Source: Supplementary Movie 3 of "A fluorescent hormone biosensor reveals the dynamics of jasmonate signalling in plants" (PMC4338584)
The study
The authors build a fluorescent sensor for perception of the stress hormone jasmonate (JA) in living Arabidopsis thaliana and use it to follow JA responses to local and distant stresses.

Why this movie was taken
It is part of the work on long-distance signalling. One cotyledon of a seedling is cut with dissection scissors and the root, which is not itself cut, is imaged by confocal microscopy. The same root is shown twice. Left, yellow: Jas9-VENUS, a nuclear-localised sensor driven by the 35S promoter and designed to be degraded when a cell perceives bioactive JA, so lower signal means more JA perception. Right, red: H2B-RFP, a nuclear histone marker driven by the same promoter, used as the reference for ratios. The printed clock runs from 0 to 120 min over 61 frames, about 2 min apart. The exact moment of cutting relative to 0 min, the scale and which end of the view is nearer the root tip are not stated.

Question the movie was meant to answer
Does the sensor signal in the root change after a cotyledon is wounded, and if so when, by how much and in which tissues, compared with the reference marker?

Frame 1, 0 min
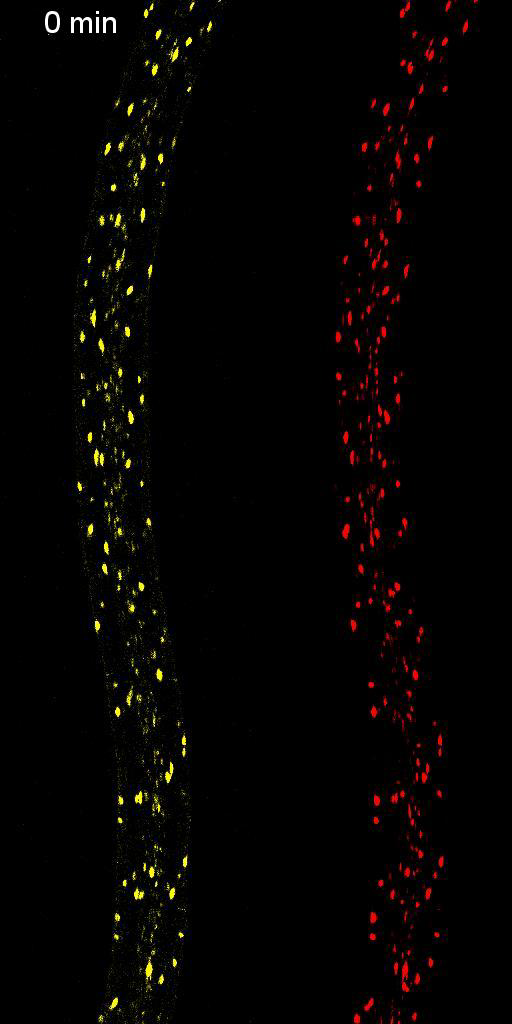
This is the uncut, differentiated-looking root of an Arabidopsis seedling: outer layers (epidermis, cortex, endodermis) surround a central stele whose xylem and phloem connect it to the shoot. Every cell expressing Jas9-VENUS carries a degradable version of the JA receptor's target. From other work, wounding produces JA-Ile, which joins the F-box protein COI1 to the Jas motif; SCF-COI1 then ubiquitinates the sensor and the proteasome destroys it. H2B-RFP, locked into chromatin, should be spared, so selective sensor loss would report JA perception rather than a general change in expression or focus. Cutting a cotyledon tests whether a signal, or JA itself, travels down to uncut root cells.

At 0 min the root still holds plenty of sensor, so JA perception is probably low in most outer cells: their large nuclei are strongly labelled along the whole visible length, with H2B-RFP in the matching nuclei. The narrow, elongated nuclei of the stele hold much fainter, grainy Jas9-VENUS, although H2B-RFP is clearer there. This lower starting ratio could mean higher basal JA perception, less sensor accumulation, or different optical losses with depth. One frame cannot separate these, nor show whether a wound response has already begun (the cotyledon may already be cut), so each tissue must be compared with its own start.

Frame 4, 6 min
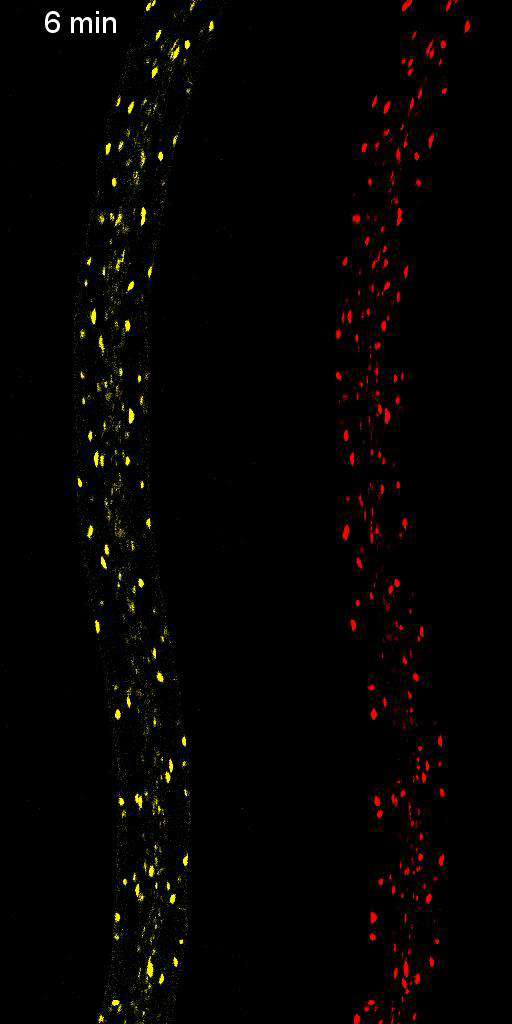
Root cells still hold most of their Jas9-VENUS, so the first 6 min show no clear, tissue-wide rise in JA perception. The outer-layer nuclei stay strongly labelled along the whole visible length, and the stele keeps its faint, grainy sensor signal, with no front of loss moving along the root. A few individual nuclei fade or become grainy, but some of their H2B-RFP partners weaken too and neighbouring cells do not follow. Small shifts in focus explain this better than selective degradation.

This quiet period fits a response with several steps. In other work, wound-triggered electrical signals travel centimetres within minutes, but a distant cell must then gain JA-Ile, by local synthesis or transport, before COI1 can mark enough sensor for the proteasome to lower nuclear fluorescence. The root may therefore be awaiting the signal, or already receiving it with too little sensor destroyed to detect; since the cutting time is unknown, these frames cannot give the true delay.

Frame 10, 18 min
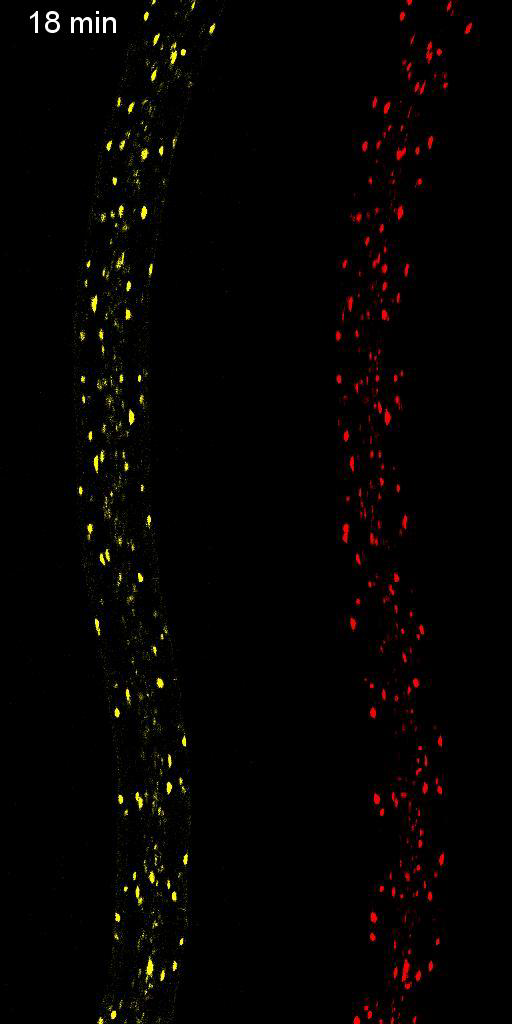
The root still keeps nearly all its Jas9-VENUS at 18 min, so perceived JA has not risen enough to clear the sensor from any tissue. The same large outer nuclei stay bright in both Jas9-VENUS and H2B-RFP along the whole visible length, and no advancing front of loss appears.

The stele behaves the same way. Its grainy sensor signal flickers from scan to scan, but averaged along the root it is only about 2% below its early level, the same small change as in the outer layers and little more than H2B-RFP shows. A vascular lead, which would be expected if a shoot signal arrived through the phloem or xylem, is therefore not detectable yet.

Sensor level is a balance: the 35S promoter keeps supplying new protein while SCF-COI1 and the proteasome remove it. A small rise in JA-Ile could therefore speed up turnover without producing a visible drop yet, especially in nuclei bright enough to saturate the display.

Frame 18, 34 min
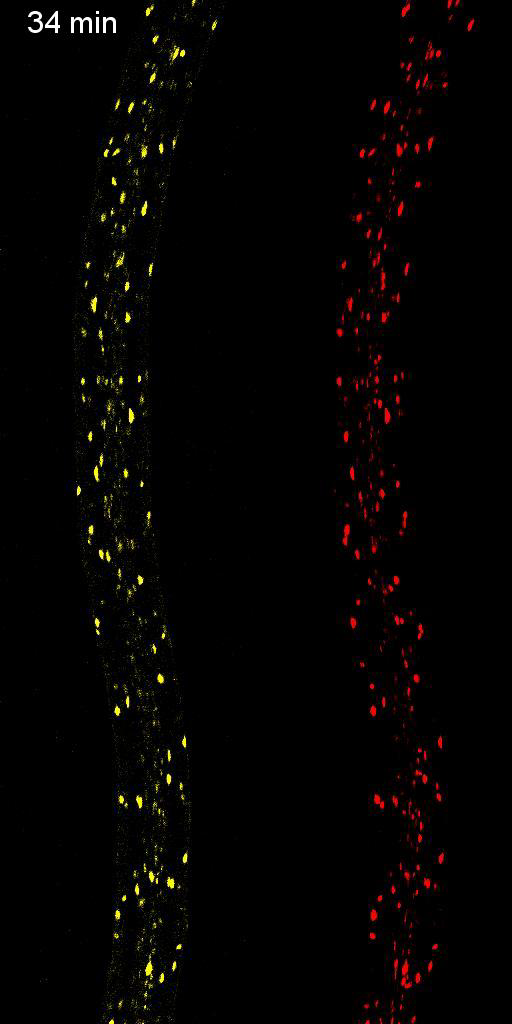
The root still shows no tissue-wide rise in JA perception by 34 min. Large outer nuclei stay strongly labelled with Jas9-VENUS; averaged over the outer layers both markers have drifted down by only a few per cent, and their ratio is almost unchanged, so a small focus or bleaching drift explains this better than degradation. A few outer nuclei turn grainy in one scan, including one at the root margin in the upper half, while their H2B-RFP partners stay bright, but neighbours do not follow. Such isolated cases look like sampling noise in dim nuclei rather than cell-by-cell JA perception.

The stele may be just starting to differ. Its faint sensor signal is about 6% below its early level although H2B-RFP there has not fallen, and no front of loss runs along it. That is only slightly more than the drift in the outer layers, so it is at the edge of what can be read. JA-Ile has probably not yet arrived in quantity, or is clearing sensor only slightly faster than the 35S promoter replaces it.

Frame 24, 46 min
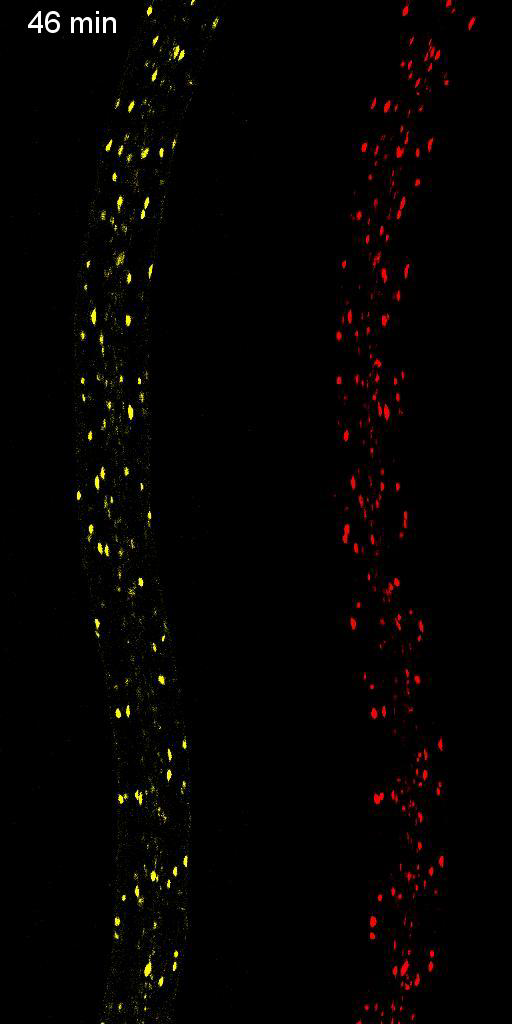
The stele is now starting to perceive JA, while the outer root cells still keep most of their Jas9-VENUS. The faint sensor signal along the vascular core falls from about 94% of its early level at 34 min to about 79% at 46 min, while H2B-RFP in the same tissue stays level; a slip out of focus would have dimmed both. The fall steepens after about 40 min. It is about equal in the upper, middle and lower stretches, so no part of the visible vasculature clearly leads. This fits JA-Ile, or a signal that triggers its synthesis, reaching the root through the vasculature. In leaves, wound jasmonates made by LOX6, an enzyme of xylem contact cells, spread outwards from the veins (PMC4931396), so a vascular start is plausible.

The large outer nuclei remain bright in both markers, with about 92% of their early signal and no front spreading outward from the stele. Uniform bleaching is therefore a poor explanation, because it should have taken a similar fraction from nuclei outside the stele. Saturation in the brightest outer nuclei could hide a small loss there.

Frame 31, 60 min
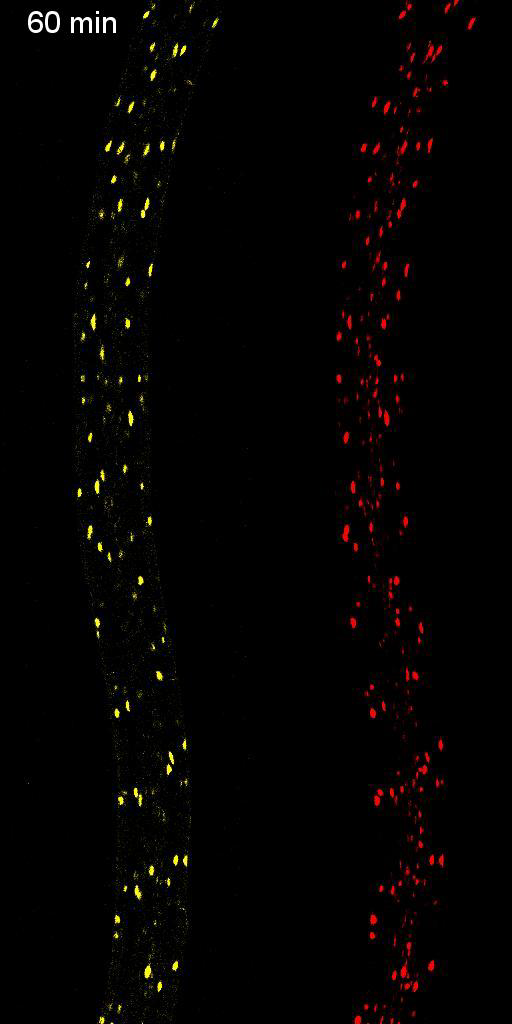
The stele is now clearly perceiving JA. Its Jas9-VENUS falls from about 79% of the early level at 46 min to about 53% at 60 min, the steepest loss so far, while the narrow vascular nuclei keep about 95% of their H2B-RFP. A slip out of focus should have dimmed both markers. Faster bleaching of VENUS than RFP is also unlikely as the main cause, because outer nuclei scanned at the same time still hold about 90% of their sensor, including dim ones that start no brighter than stele nuclei. COI1-dependent degradation is therefore the best explanation.

The loss shows no obvious front: stretches along the visible stele fall together within several minutes and in no order from one end to the other, as if JA-Ile rises all along this vasculature. The frames cannot tell whether JA travelled from the shoot or a fast signal triggered its synthesis locally.

Most large outer nuclei still hold abundant sensor, so their JA perception lags or stays too low to clear it. One nucleus near the lower margin slides along its cell in both markers, probably ordinary cytoskeleton-driven movement rather than sensor turnover.

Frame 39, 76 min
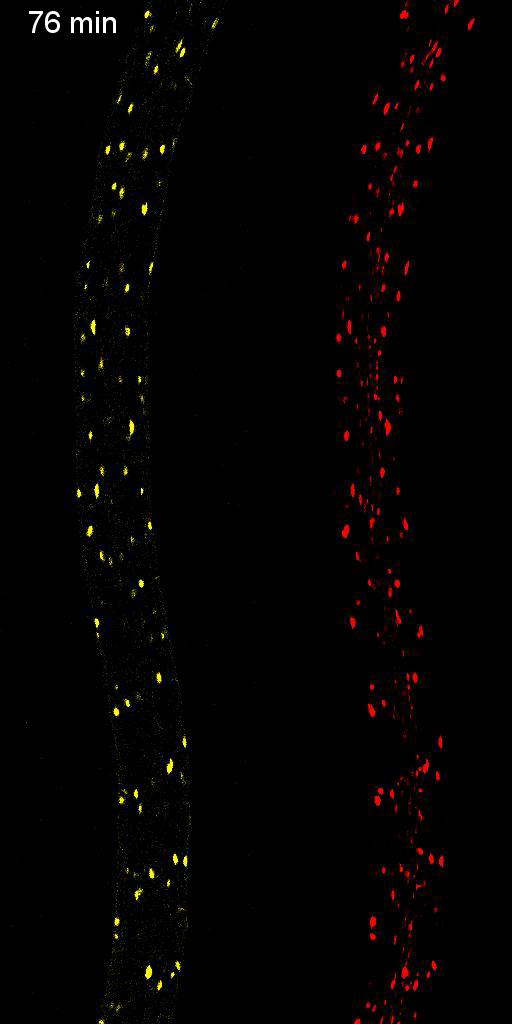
Jas9-VENUS loss now reaches outer root cells while it continues in the stele, so JA perception is rising beyond the vasculature. Between 60 and 76 min the stele drops from about half to about a third of its early sensor level. The outer layers, which had barely changed, fall from about 90% to 80%; several outer nuclei, especially in the upper half, gradually shrink or turn grainy in the sensor channel while their H2B-RFP partners stay strong.

The outer response is patchy and slow: about a third of outer nuclei have lost a fifth or more of their signal, many large bright ones look unchanged, and no front moves along the root. Cells may differ in JA-Ile, or simply in starting sensor, since a saturated display hides early loss in the brightest.

The vascular lead itself is not just a product of weak starting signal, because outer nuclei as dim as those of the stele also lag. When 1 µM coronatine, a JA-Ile mimic, bathes a root of this line in another movie of the study, stele and outer layers both fall by about half in 4 min. The outer cells here are therefore probably receiving active hormone later or at lower level, perhaps after it spreads outward from the stele.

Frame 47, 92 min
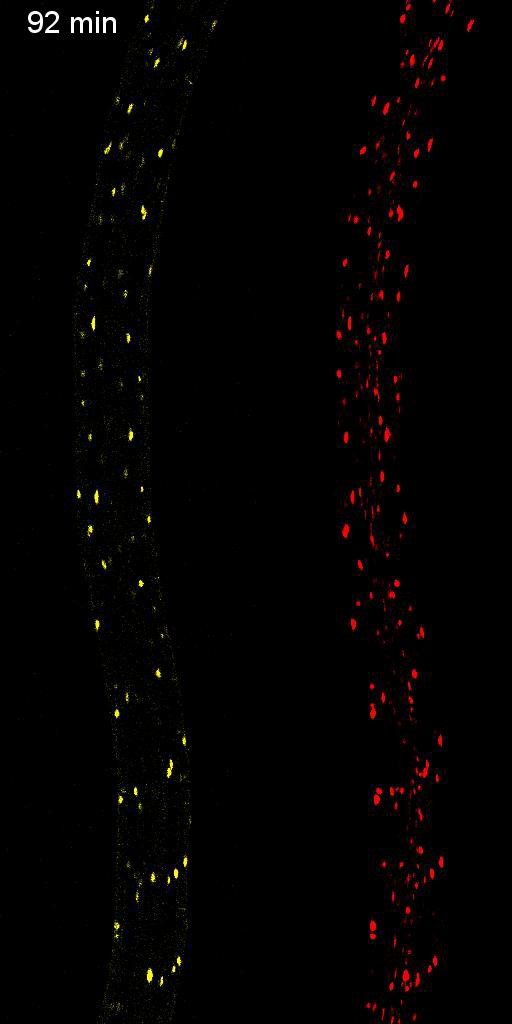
Outer root cells are now losing Jas9-VENUS more widely, so JA perception has probably risen through much of the visible root rather than in a few scattered cells. Between 76 and 92 min, several outer nuclei in the upper half turn from solid to grainy, and one between the outer nuclei in the lower part fades too; about a third of outer nuclei are now below half their early signal. Many larger nuclei keep a bright core but look smaller, as expected if their sensor is falling below display saturation. H2B-RFP stays strong in most partners and along the stele, so the nuclei themselves are neither shrinking nor leaving focus. The stele, already down to about a quarter of its sensor, changes more slowly, probably because little is left to destroy.

The outer decline is gradual and has no front, suggesting that JA-Ile rises throughout this stretch and SCF-COI1 increasingly outpaces new synthesis. Bright survivors may simply have begun with more sensor. Even dim outer nuclei held steady through the first hour of scanning, so steady bleaching cannot account for this later, accelerating fall.

Near the lower margin, one nucleus slides away from its neighbour in both markers, which is movement, not turnover.

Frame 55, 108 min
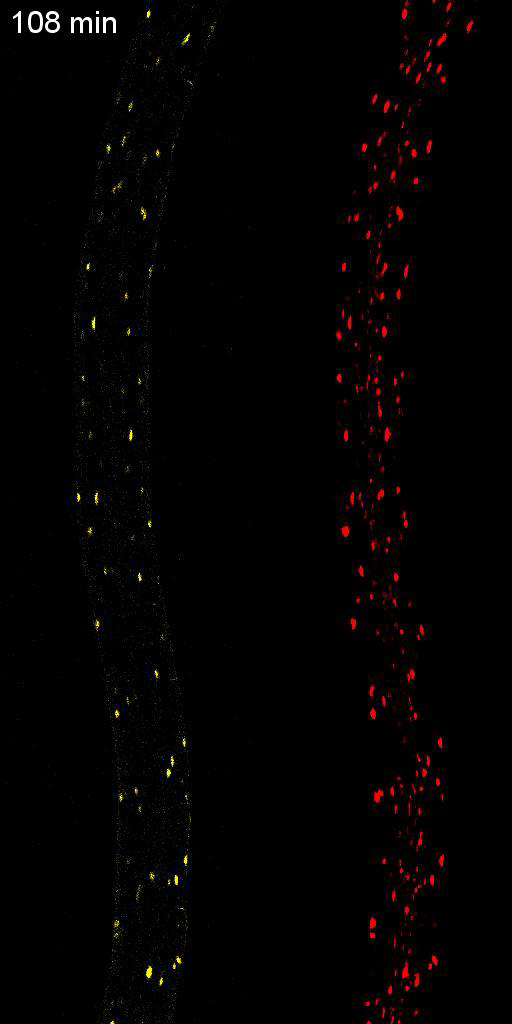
The outer root cells keep losing Jas9-VENUS, and the loss now includes nuclei that had been among the brightest, so sustained JA perception probably extends well beyond the stele. From 92 to 108 min, large outer nuclei in the upper and middle root turn from solid to grainy or shrink to a small core. Several dimmer ones almost vanish, gradually over successive scans. Their H2B-RFP partners and the vascular rows stay strong, so neither loss of focus nor a general fall in nuclear protein explains it.

The response is still uneven: some nuclei near the lower end remain bright, either because they held more sensor or because JA-Ile is lower there. No lasting recovery appears. In other work, JA induces native JAZ repressors as feedback, but the 35S-driven sensor lacks that promoter control, so it should refill only when degradation slows. Removal therefore probably still exceeds synthesis, although VENUS-specific bleaching could contribute.

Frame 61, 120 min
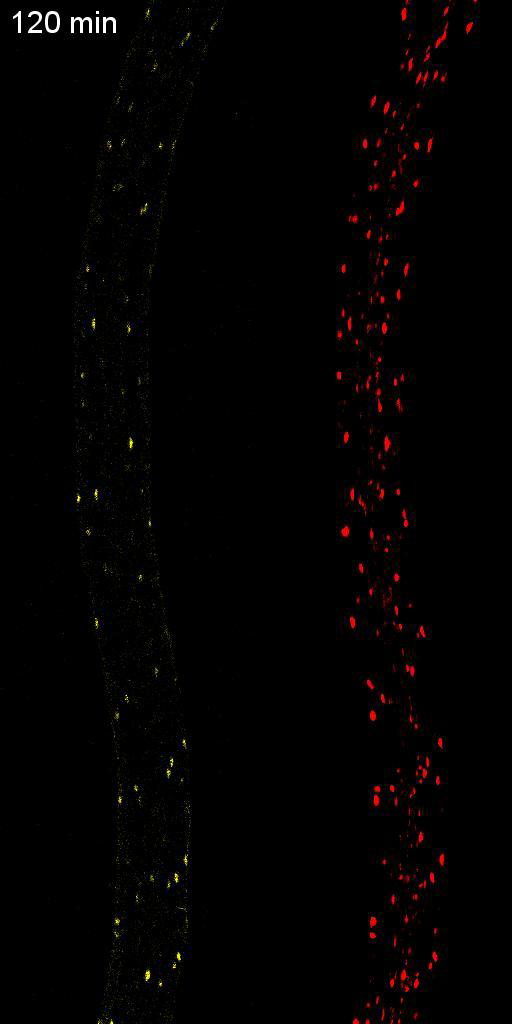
Root cells are still removing Jas9-VENUS faster than they replace it at 120 min, so JA perception probably stays high to the end. Outer nuclei in the upper and middle root fade further to sparse grains, and several lower down, including one of the brightest near the lower end, dwindle too. Their H2B-RFP partners remain strong. Because the lower-end holdouts are now declining, a larger starting pool of sensor explains their persistence better than an absence of JA-Ile.

Overall, the uncut root selectively loses sensor from the inside outwards: the stele begins at about 40 min and is at half by about 60 min, whereas outer cells decline clearly from about 76 min and most pass half between about 92 and 110 min. By the end nine in ten outer nuclei are below half, a few stay bright, and nothing recovers; only the stele levels off, with little sensor left. This fits a wound signal from the cotyledon raising JA-Ile first in the vasculature and later around it. Display saturation makes the outer losses look smaller and later than they are, but dim outer nuclei also lag the stele, so the order is real. The images cannot distinguish transported JA from local synthesis.

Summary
Jas9-VENUS level in each root nucleus balances steady 35S-driven supply against removal. From other work, wounding raises JA-Ile, which joins COI1 to the Jas motif so that the proteasome destroys the sensor; H2B-RFP is not a target.

After a cotyledon was cut, the uncut root kept nearly all its sensor through 18 min and changed by only a few per cent by 34 min. The stele then lost sensor selectively: about a fifth by 46 min, half by 60 min and two-thirds by 76 min, levelling off near 20% while most of its H2B-RFP persisted. Outer cells held about 90% at 60 min, dimmed visibly by 76 min and mostly passed half between 92 and 110 min. No front moved along the root, and nothing recovered.

JA perception therefore probably rose all along the visible stele first and outside it about 40 min later. In leaves, wound jasmonates spread outward from veins (PMC4931396), so outward spread is a plausible but unproven cause. Whether JA came from the shoot or was made locally after a faster signal remains unknown.

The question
Yes, sensor falls in the uncut root far more than H2B-RFP, whose total drifts down by only about 15%. Compare 0, 34, 60, 92 and 120 min: stele loss begins at about 40 min and outer loss is clear from about 76 min. By the end the stele keeps under a quarter of its displayed sensor and the outer layers under half, with nine in ten outer nuclei below half. Saturation makes the outer figures underestimates. The order does not come from the stele's weak start: outer nuclei of similar brightness also lag, and coronatine in the study's first movie halves both tissues in about 4 min. Bleaching is a poor explanation, because the loss starts late and differs between tissues in the same scans. What is missing is an unwounded root and the time of cutting. In independent work, repeated cotyledon wounding also lowered Jas9-VENUS along the root (PMC4466561).

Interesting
First, some outer nuclei travel along their cells. One in the middle root shifts toward the lower end from 0 min to about 100 min in both markers, then turns back, while a neighbour stays still. It is probably ordinary actin-driven migration; a link to wounding is a guess. Track nuclei in wounded and unwounded roots, with and without actin inhibitors.

Second, neighbouring outer cells differ: at 120 min a few nuclei remain bright beside nearly empty ones. Nuclei that start brighter tend to reach half later, so starting sensor and saturation probably explain part of this, but cell type or JA-Ile level could contribute. Measure unsaturated single-nucleus decay rates, assign cell types in three dimensions, and apply uniform JA.

Third, the stele begins with about half the displayed sensor-to-H2B-RFP ratio of the outer nuclei. Its cause is unclear: basal JA perception, weaker sensor accumulation or optical depth. The coronatine-treated root shows no such deficit at its start, so it may not be a fixed property of the tissue. Compare a degradation-resistant Jas9-VENUS and a *coi1* mutant; a ratio restored in both would support basal perception.

